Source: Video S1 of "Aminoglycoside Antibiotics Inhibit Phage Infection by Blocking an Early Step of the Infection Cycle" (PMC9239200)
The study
The authors grow bacteria that carry resistance genes to aminoglycoside antibiotics, expose them to phages with or without these drugs, and ask whether and how the drugs affect infection.

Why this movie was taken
To follow infection by live imaging. Streptomyces venezuelae ATCC 10712 carrying plasmid pIJLK04 (apramycin-resistant) was grown from spores into mycelium in chambers of a microfluidic chip at 30°C: 6 h in medium with 2.5 µg/mL apramycin, then 3 h at the final dose. Medium with the final dose and phage Alderaan (10^8 PFU/mL) was then supplied continuously at 200 nL/min. Three panels, left to right: 0, 5 and 10 µg/mL apramycin. Phase contrast, no fluorescent marker; phages are not labelled. Images were acquired every 5 min; the printed clock runs from 0.0 to 16.1 hours. Clock zero is probably the start of phage supply, but this is not stated for the video. Scale bar 10 µm.

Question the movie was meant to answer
What happens to the growth and appearance of the mycelium over time under phage supply, and does it differ between the three apramycin concentrations?

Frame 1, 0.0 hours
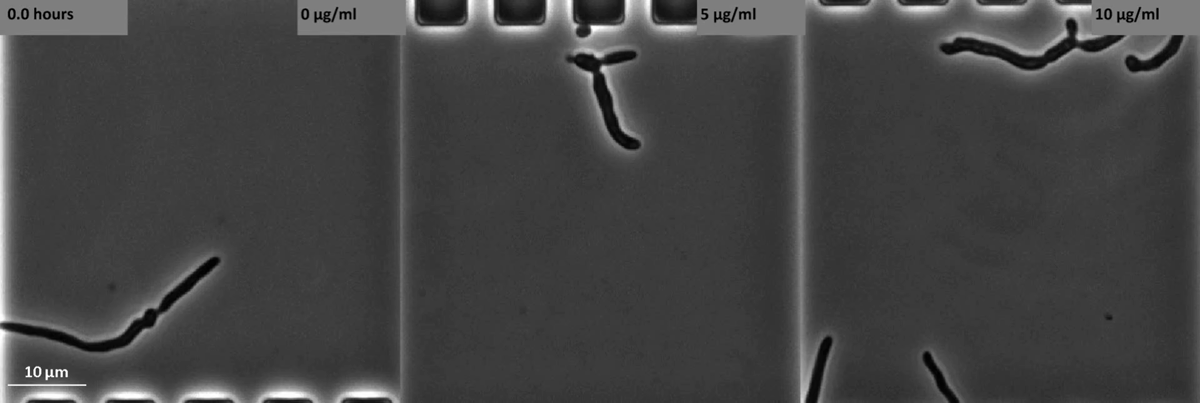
Streptomyces venezuelae grows as a mycelium of hyphae that extend only at their tips. In Streptomyces, the polar protein DivIVA directs wall synthesis there and marks new branch sites; occasional cross-walls leave long compartments holding several chromosomes. A lytic phage must adsorb, inject its DNA, replicate, assemble particles and break the wall, so one burst can empty a whole compartment and seed its neighbours. Alderaan makes clear plaques on this strain and has no recognisable integrase (PMC7650747), so it probably behaves as a lytic phage.

Apramycin binds the 30S ribosomal subunit and blocks translation. The plasmid lets these cells grow despite it, probably through an acetyltransferase that modifies the drug. The test is whether apramycin that resistant cells tolerate still interferes with the phage inside them, which would show as mycelium that keeps growing under constant phage supply.

For now the germlings look young and intact in all three chambers. Their hyphae are uniformly phase-dark, meaning dense cytoplasm, with no pale, emptied stretches. Without drug, a hypha with some 32 µm in view runs through a swollen, knobbly middle, probably the germinated spore. At 5 µg/mL a short germling has several arms, and at 10 µg/mL several hyphae are present, one with a short side branch. Starting biomass differs, so each chamber is best judged against its own beginning. Adsorbed phages would be invisible here.

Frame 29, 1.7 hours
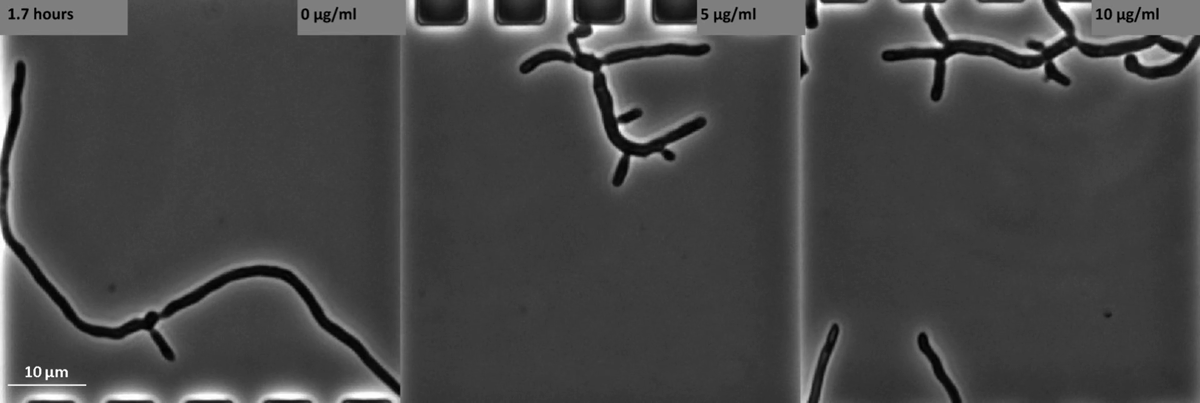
Polar growth dominates this interval in all three chambers, so phage infection has not yet stopped most hyphae. Without drug, the tip on the open side of the spore adds nearly 30 µm and leaves the field. The opposite arm, pressed against the chamber wall, is deflected and grows along it. A side branch emerges from the spore region by about 1.3 hours, as a new growing pole becomes active.

With apramycin, the mycelium advances more slowly but branches more: leading tips add roughly 7 to 9 µm at 5 and 10 µg/mL, while several laterals sprout. Residual translation inhibition could slow the tips, but with so few germlings, differences in age or vigour could too.

At 10 µg/mL, one of two separate hyphae fails abruptly. It advances almost 4 µm by 0.4 hours, but by 0.9 hours it has turned pale inside, narrowed and drawn back by about 2 µm, and it then stays that way. A wall that shrinks as the interior pales points to lost turgor and some lost cytoplasm, although no debris appears. Drug or mechanical damage is possible; a full lytic cycle within an hour would be surprisingly fast. The other separate hypha stays dark but gains only 1 to 2 µm. No compartment in the growing mycelium has emptied, which fits phages that have not adsorbed, are still replicating, or have been blocked.

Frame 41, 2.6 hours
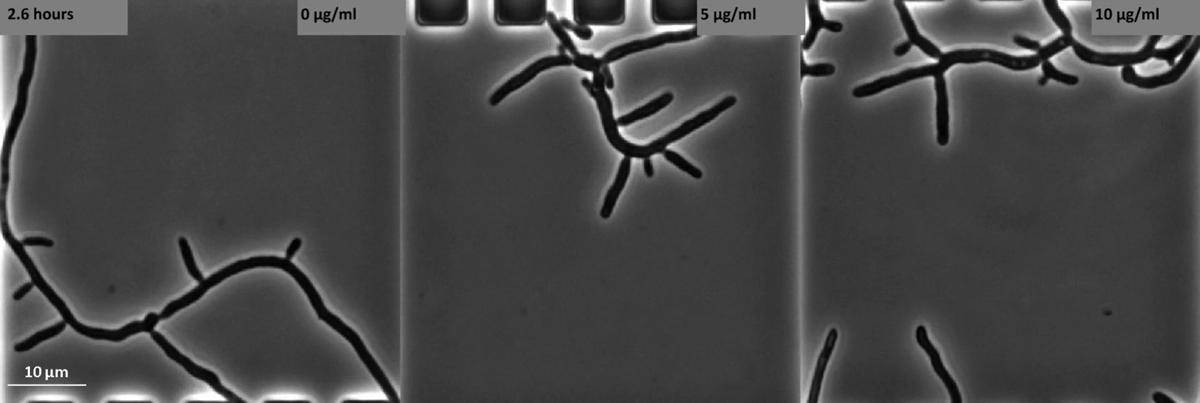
The mycelium without drug shifts from mainly lengthening to branching: at least five laterals emerge along older stretches of the hypha, showing that it can still establish new growing poles and build wall there. This also corrects the earlier impression that branching was stronger with apramycin; the drug-free germling was probably just at a different stage. Its spore-region branch adds about 10 µm and reaches the chamber edge.

At 5 and 10 µg/mL, measurable tips gain only about 4 to 6 µm while young laterals lengthen and a few new ones appear. This repeated lag fits partial translation inhibition despite resistance, though different ages remain possible.

The two isolated hyphae at 10 µg/mL still do not extend, and one stays pale inside. Its persistence makes a brief focus shift less likely, leaving cytoplasmic loss, drug damage or infection possible. No lytic burst is visible, and the growing mycelium stays phase-dark in all three chambers, so phage protection cannot yet be judged.

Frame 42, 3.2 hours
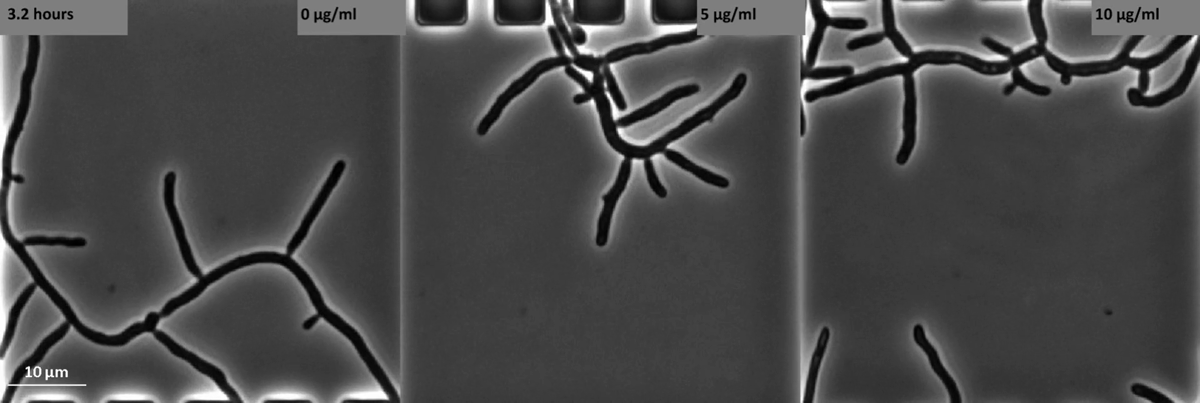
Without drug, the mycelium puts its growth into the new branches. Two laterals gain about 8 and 11 µm in 0.6 h, a third gains about 4-5 µm, and two new buds break through the older wall, so polarity and wall synthesis remain active despite phage supply.

At 5 and 10 µg/mL, measured tips add only about 3 to 4 µm. The comparison now includes laterals of similar age, so developmental stage explains the lag less well. A residual translation cost of apramycin is probable, though the germlings are few.

At 10 µg/mL, the connected mycelium also shifts bodily by about 4 µm, probably pushed by growth outside the view, and a young branch curves near its tip. Tiny pale spots move with its main hypha, so they lie within it; storage inclusions are possible, and they are not emptied compartments. The two isolated hyphae remain stalled. With no lysis in any chamber, protection still cannot be judged.

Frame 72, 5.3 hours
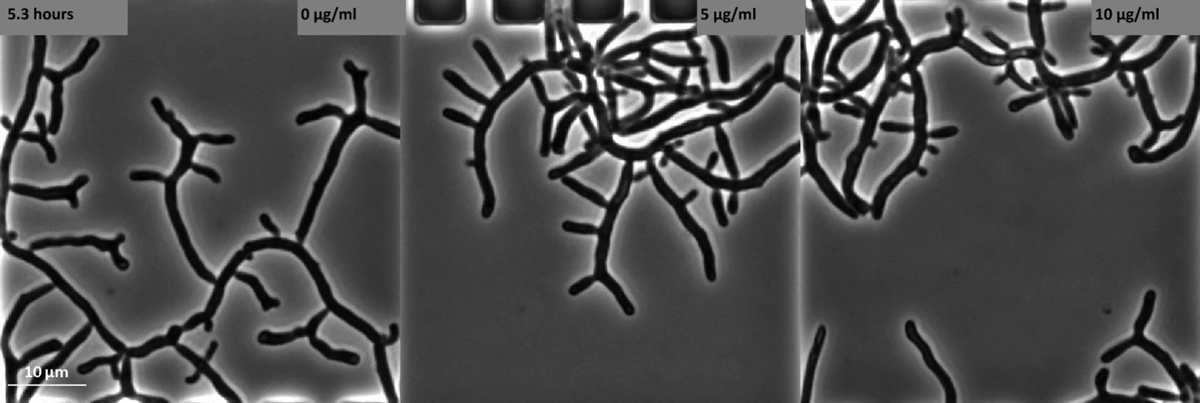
Drug-free tips first fork and then slow down together. Around 3.6 to 4.0 hours several leading branches swell and split into two or three prongs, and shorter laterals fork by 4.5 hours. In Streptomyces, such forking can follow breakup of the DivIVA tip complex, for example when the kinase AfsK is overproduced (PMC13432765). The near-synchrony suggests a shared stress, possibly phage infection, but a medium change or ordinary branching could also explain it.

Typical drug-free tips drop from about 10 µm/h near 3 hours to about 3 µm/h around 4.5 hours and 1 to 2 µm/h by 5.3 hours. Sharing growth among more poles explains only part of this, because the hyphal length in view, which had risen by almost half each hour, now rises by only about 15%. At 5 µg/mL, free leading hyphae hold about 5 µm/h, sprout many laterals and overtake the drug-free mycelium in total length. The slowing therefore belongs to the drug-free chamber, as expected if infection were draining synthesis from growth.

A few tips also fork at 5 and 10 µg/mL, so forking is not confined to drug-free cells. At 10 µg/mL the connected mycelium branches and thickens, and a second part of it, forked at the tip, grows in near the far corner; the two isolated hyphae stay stalled.

No clear compartment emptying is visible in the growing mycelium, so protection remains unproven.

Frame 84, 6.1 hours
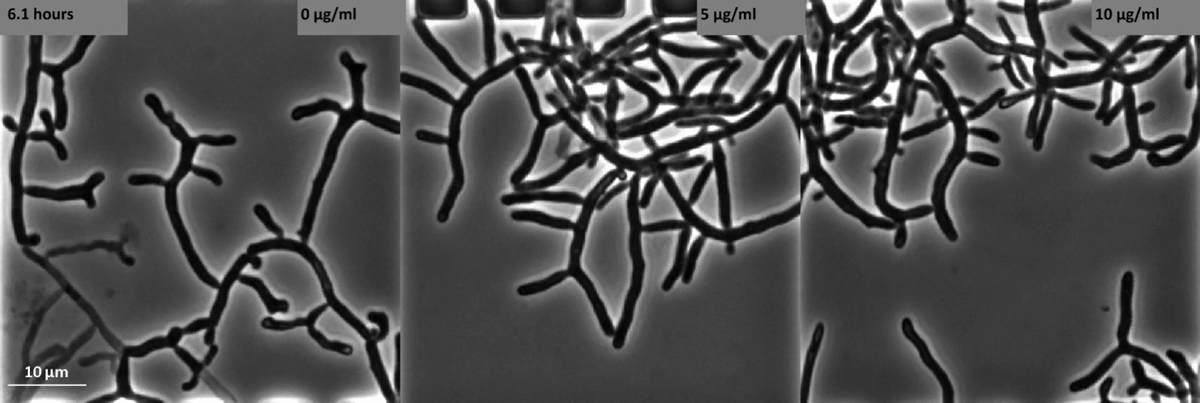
The drug-free mycelium now loses its first compartments, very probably to phage lysis. Between 5.7 and 6.1 hours, a stretch of main hypha roughly 18 µm long, with its side branches, goes from phase-dark to a pale ghost, and granular material lies beside it. The cytoplasm has escaped while the wall outline persists. The neighbouring hypha stays dark up to a sharp boundary at each end, so cross-walls probably contained the loss. The outer part of the spore-region branch empties in the same interval, although dark hyphae separate it from the first ghost, so at least two compartments failed independently.

Growth failed first: drug-free tips had almost stopped by 5.7 hours, while still dark. That order fits phage taking over host synthesis before breaking the wall, and makes infection a likelier cause of the earlier slowing and perhaps of the forking. A few surviving branches also show pale interiors, perhaps the next to empty.

At 5 µg/mL, leading hyphae advance about 5 to 8 µm, partly by being pushed sideways, and laterals lengthen; at 10 µg/mL, the connected mycelium also grows, while the isolated hyphae stay stalled. One short branch at 10 µg/mL has turned pale at its tip as well, so paling alone does not prove infection. Neither treated mycelium shows comparable ghosts, the first evidence here for protection, though delayed infection remains possible.

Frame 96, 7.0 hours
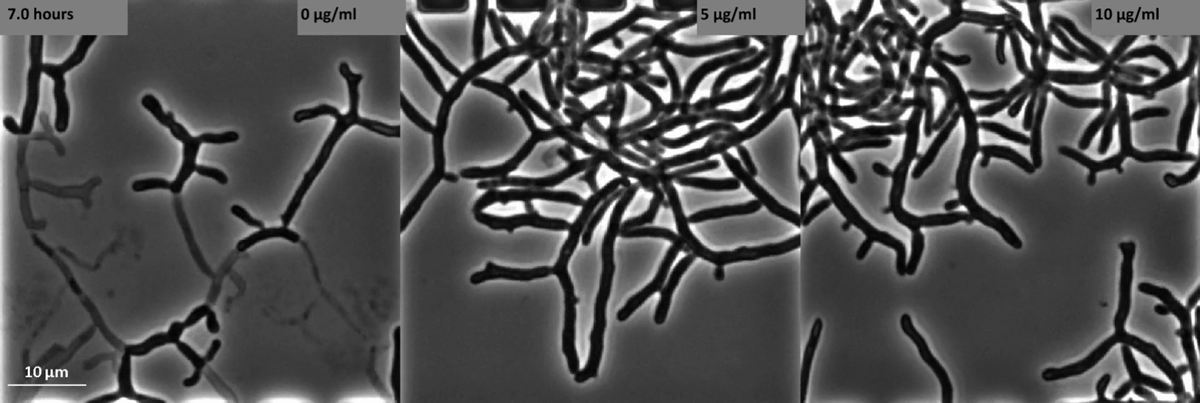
Lysis now runs through the drug-free mycelium compartment by compartment. By 6.5 hours the stalk of the central forked branch, the neighbouring main hypha and one flank of the arching hypha with its side branches have become ghosts, with granular debris beside them, while the crown of the arch stays dark. By 7.0 hours the hypha adjoining the first ghost has emptied too. A side branch that had a pale interior is among those lost, so that paling may have been late infection; a similarly pale branch at 10 µg/mL had not emptied by 6.5 hours, so the sign is not specific.

Sharp dark-to-pale boundaries again suggest cross-walls sealing off survivors, including the forked tip cluster. These survivors barely extend, so they may be infected, or cut off from the hypha that fed them. The centre emptied while darker spore-region compartments still separated it from the first ghost, which fits scattered, staggered infections better than spread only between neighbours.

With apramycin, the connected mycelia lengthen, branch and push one another aside; one leading tip at 5 µg/mL advances about 4 µm. No clear ghosts appear, strengthening the case for protection, though dense overlap could hide some. The isolated hyphae at 10 µg/mL remain stalled.

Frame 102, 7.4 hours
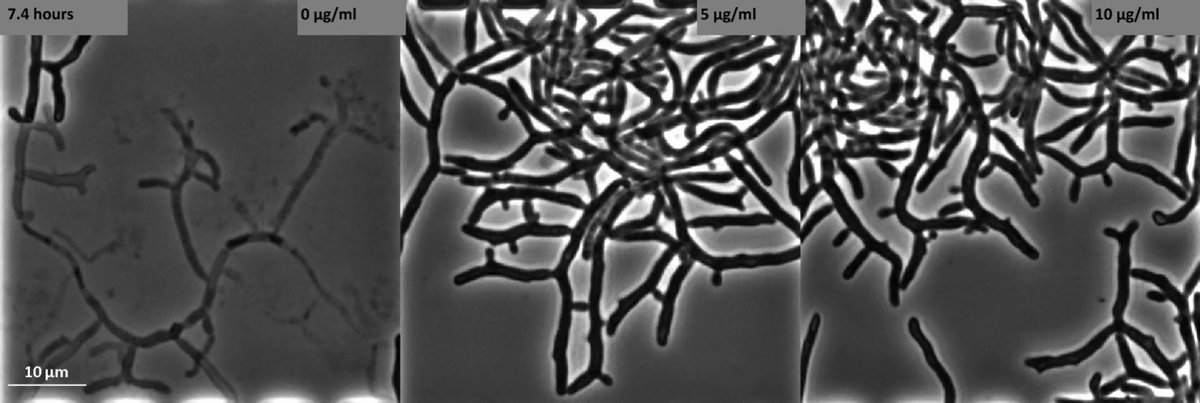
The drug-free mycelium has nearly completed its collapse. The forked tip cluster, the long diagonal hypha and the spore-region compartments, all dark at 7.0 hours, have emptied to ghosts, with fresh granular debris around the tips. Their loss soon after extension stalled supports infection as the reason they stopped, though being cut off from the hypha that fed them may have contributed. Short dark plugs persist along the ghosts, perhaps small intact compartments or retained cytoplasm; only the hyphae at the upper edge remain extensively dark, and they barely advance. Older ghosts look somewhat darker against their surroundings, more likely from altered contrast than from refilling.

With apramycin, polar growth continues. At 5 µg/mL, a lateral bridges the gap between two parallel hyphae and the leading tips branch; at 10 µg/mL, laterals lengthen, new buds appear and one tip forks. A few hyphae at 5 µg/mL look paler, possibly from overlap or early damage, but no obvious ghost network forms. The contrast strengthens the case for drug-linked protection, while the isolated 10 µg/mL hyphae stay stalled.

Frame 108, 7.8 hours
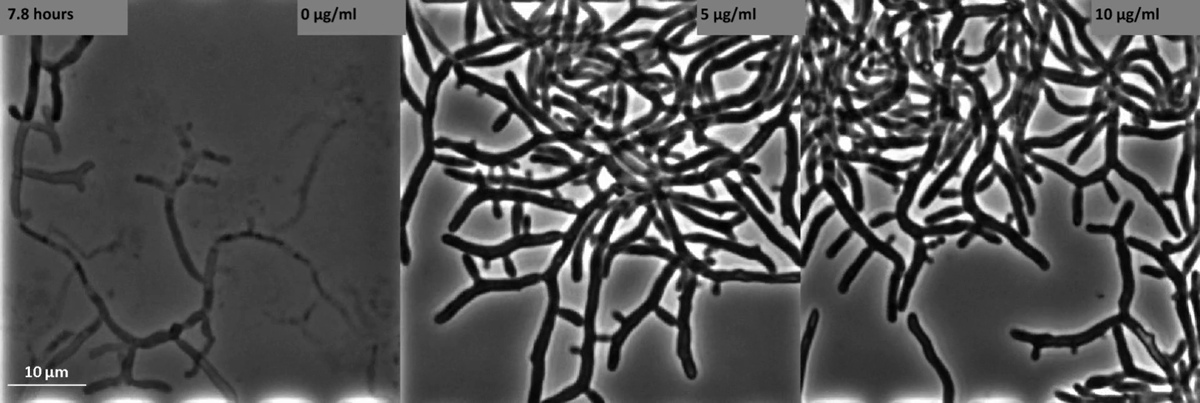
The drug-free mycelium moves from emptying to breakdown of its remains. The two dark plugs in the arching hypha mostly fade, so they were probably small compartments that lysed late. The emptied diagonal hypha softens into a thin, bent thread, and the central forked tips separate into short pieces. Loss of turgor and continued wall digestion, perhaps by phage endolysin or the bacterium's own hydrolases, could explain this. Hyphae at the upper edge stay dark but hardly extend.

At 5 µg/mL, free tips advance about 4 to 6 µm, partly pushed outward; laterals lengthen and a second one now spans a gap between neighbouring hyphae. At 10 µg/mL, several tips gain about 2 µm, and new buds appear. There, however, a stretch of about 5 µm in one branch of the lower mycelium turns pale and wavy inside a persisting outline, while the parts on either side stay dark. This is probably the first partial loss of a compartment within the growing treated mycelium, after the single hypha that paled in the first hour. Phage or other damage could have caused it, so protection may be incomplete. The isolated hyphae remain stalled.

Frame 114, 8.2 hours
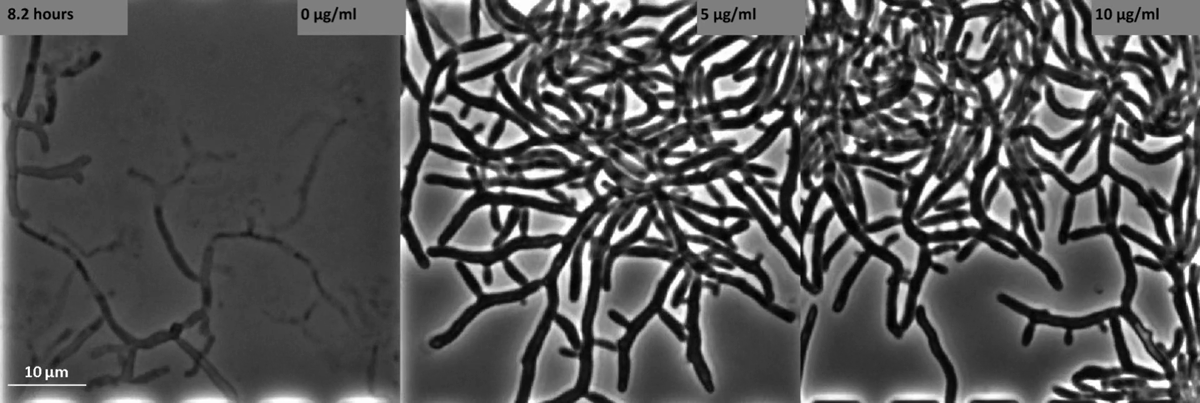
The last extensively dark drug-free hyphae, at the upper edge, now begin to fail. One arm turns pale and granular beside irregular dark remnants, while its neighbour keeps denser cytoplasm, so loss again seems to go compartment by compartment. These hyphae had barely extended for more than an hour, which fits a later infection round, though lost supply from the dead mycelium could contribute. The central forked tips fade almost completely, probably as their walls weaken and flow carries contents away. No drug-free tip visibly grows.

At 5 µg/mL, several free tips advance about 2 to 3 µm, and the long outer hypha swings aside, probably pushed by the crowd. At 10 µg/mL, a leading tip gains about 3 µm, laterals lengthen and two neighbouring tips meet. The long free arm of the lower mycelium swings by 4 to 5 µm while its branch point moves only about 1 µm, so the hypha pivots there, probably levered by growth behind it. The pale branch stays pale without clear spread to neighbours, so any loss there remains local, which fits strong but possibly incomplete protection. The central isolated hypha still hardly extends.

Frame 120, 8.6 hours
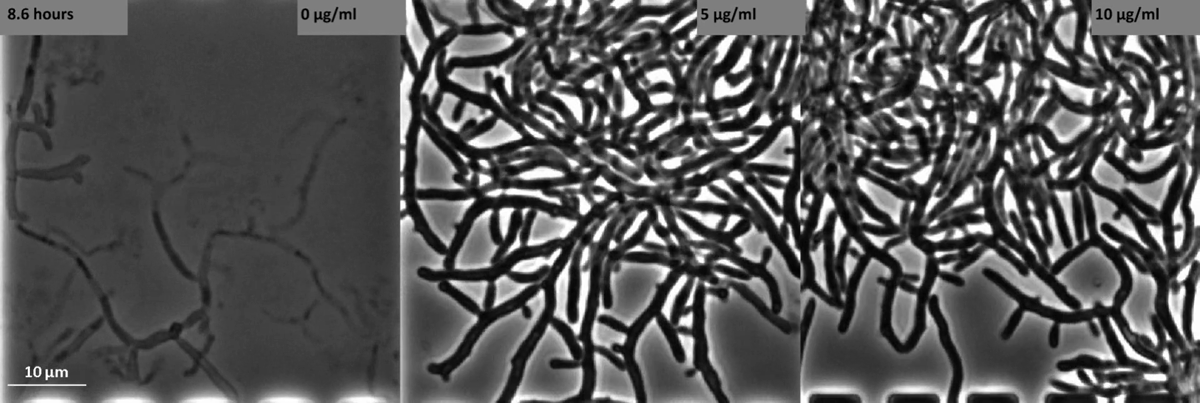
The drug-free mycelium is now essentially finished. At its upper edge the dark remnants of one arm disperse into granular debris, and a short branch beside the spore region loses definition. Some dark segments remain, but none visibly extends, so regrowth has not started.

With apramycin, polar growth now crowds the chambers enough to deform the hyphae. At 10 µg/mL, a free tip advances about 3.5 µm until it reaches another hypha, the leading tip gains about 2 µm and new buds appear. The connecting hypha bows outward, and the two hyphae whose tips met spread from a narrow hairpin into a rounded loop, probably because confined growth compresses and buckles them. The pale branch stays localised, so loss there has still not visibly spread.

At 5 µg/mL, tips and laterals also lengthen. The end of the long outer hypha, about 9 µm, turns evenly grey, however, while a neighbour close beside it stays sharp and dark. Loss of cytoplasm is therefore likelier than a move out of focus, although phage and other damage cannot be told apart. With both mycelia expanding, rare damage fits strong but incomplete protection.

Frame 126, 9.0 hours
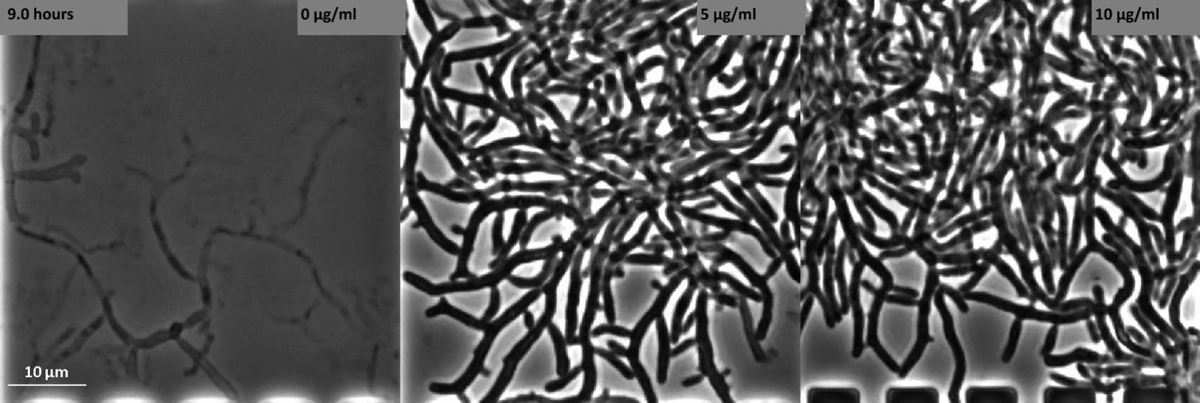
The mycelia with apramycin keep building wall at many tips, and growth in the confined space now reshapes the network. At 10 µg/mL, a bud inside an enclosed gap lengthens into a branch of about 2.5 µm. A neighbouring tip has met a hypha and bent to run alongside it, as expected when a soft growing tip hits a stiffer wall. The outer hypha shifts about 5 µm, and the rounded loop opens into an angular one, probably from compression behind them. The pale branch remains localised.

At 5 µg/mL, free tips advance about 2 µm. The outer hypha with the pale tip swings inward without clearly lengthening and is now grey along its end, beside a sharp, dark neighbour. This makes loss of cytoplasm more likely than defocus, by phage or other damage, and still leaves protection strong but perhaps incomplete.

Without drug, the surviving dark stalk becomes patchier as its contents probably continue to break down. No tip has resumed growth.

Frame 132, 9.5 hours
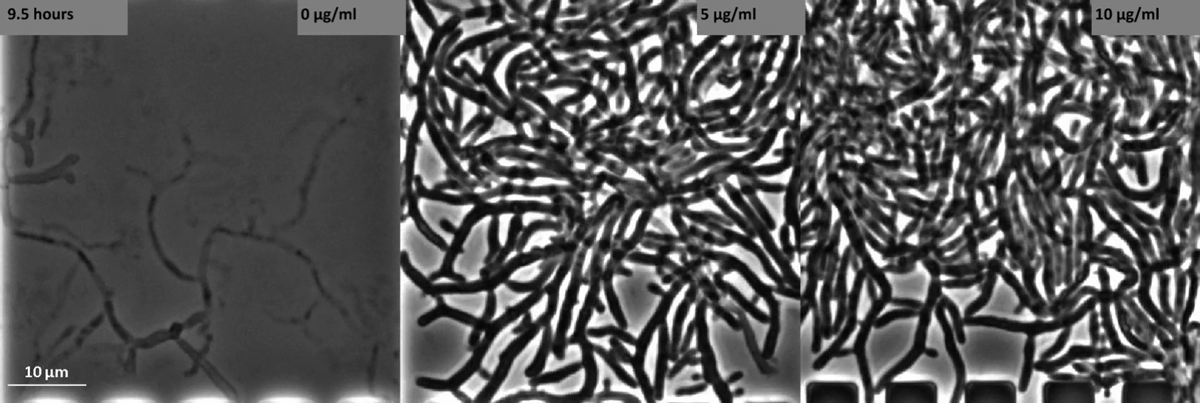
The mycelia with apramycin continue to build wall at many tips, and confinement turns that growth into compression. At 10 µg/mL, a free lateral gains roughly 2 µm, while bundles of parallel hyphae pack more tightly around the angular loop. The loop flattens and kinks, and the gap around its inner branch shrinks, probably because advancing and branching hyphae press from several sides. Buckling without pale breaks suggests that these hyphae keep their turgor and wall integrity.

At 5 µg/mL, parallel hyphae fill much of the open space along the chamber's side, and free tips lengthen as the network shifts. A grey hyphal end persists near the open edge, but no ghost network spreads from it. Grey, striped interiors in the dense bundles at 10 µg/mL most likely reflect overlapping hyphae, though small losses could now be hidden.

Without drug, the remnants barely change and no tip resumes growth. The sustained contrast still favours drug-linked protection.

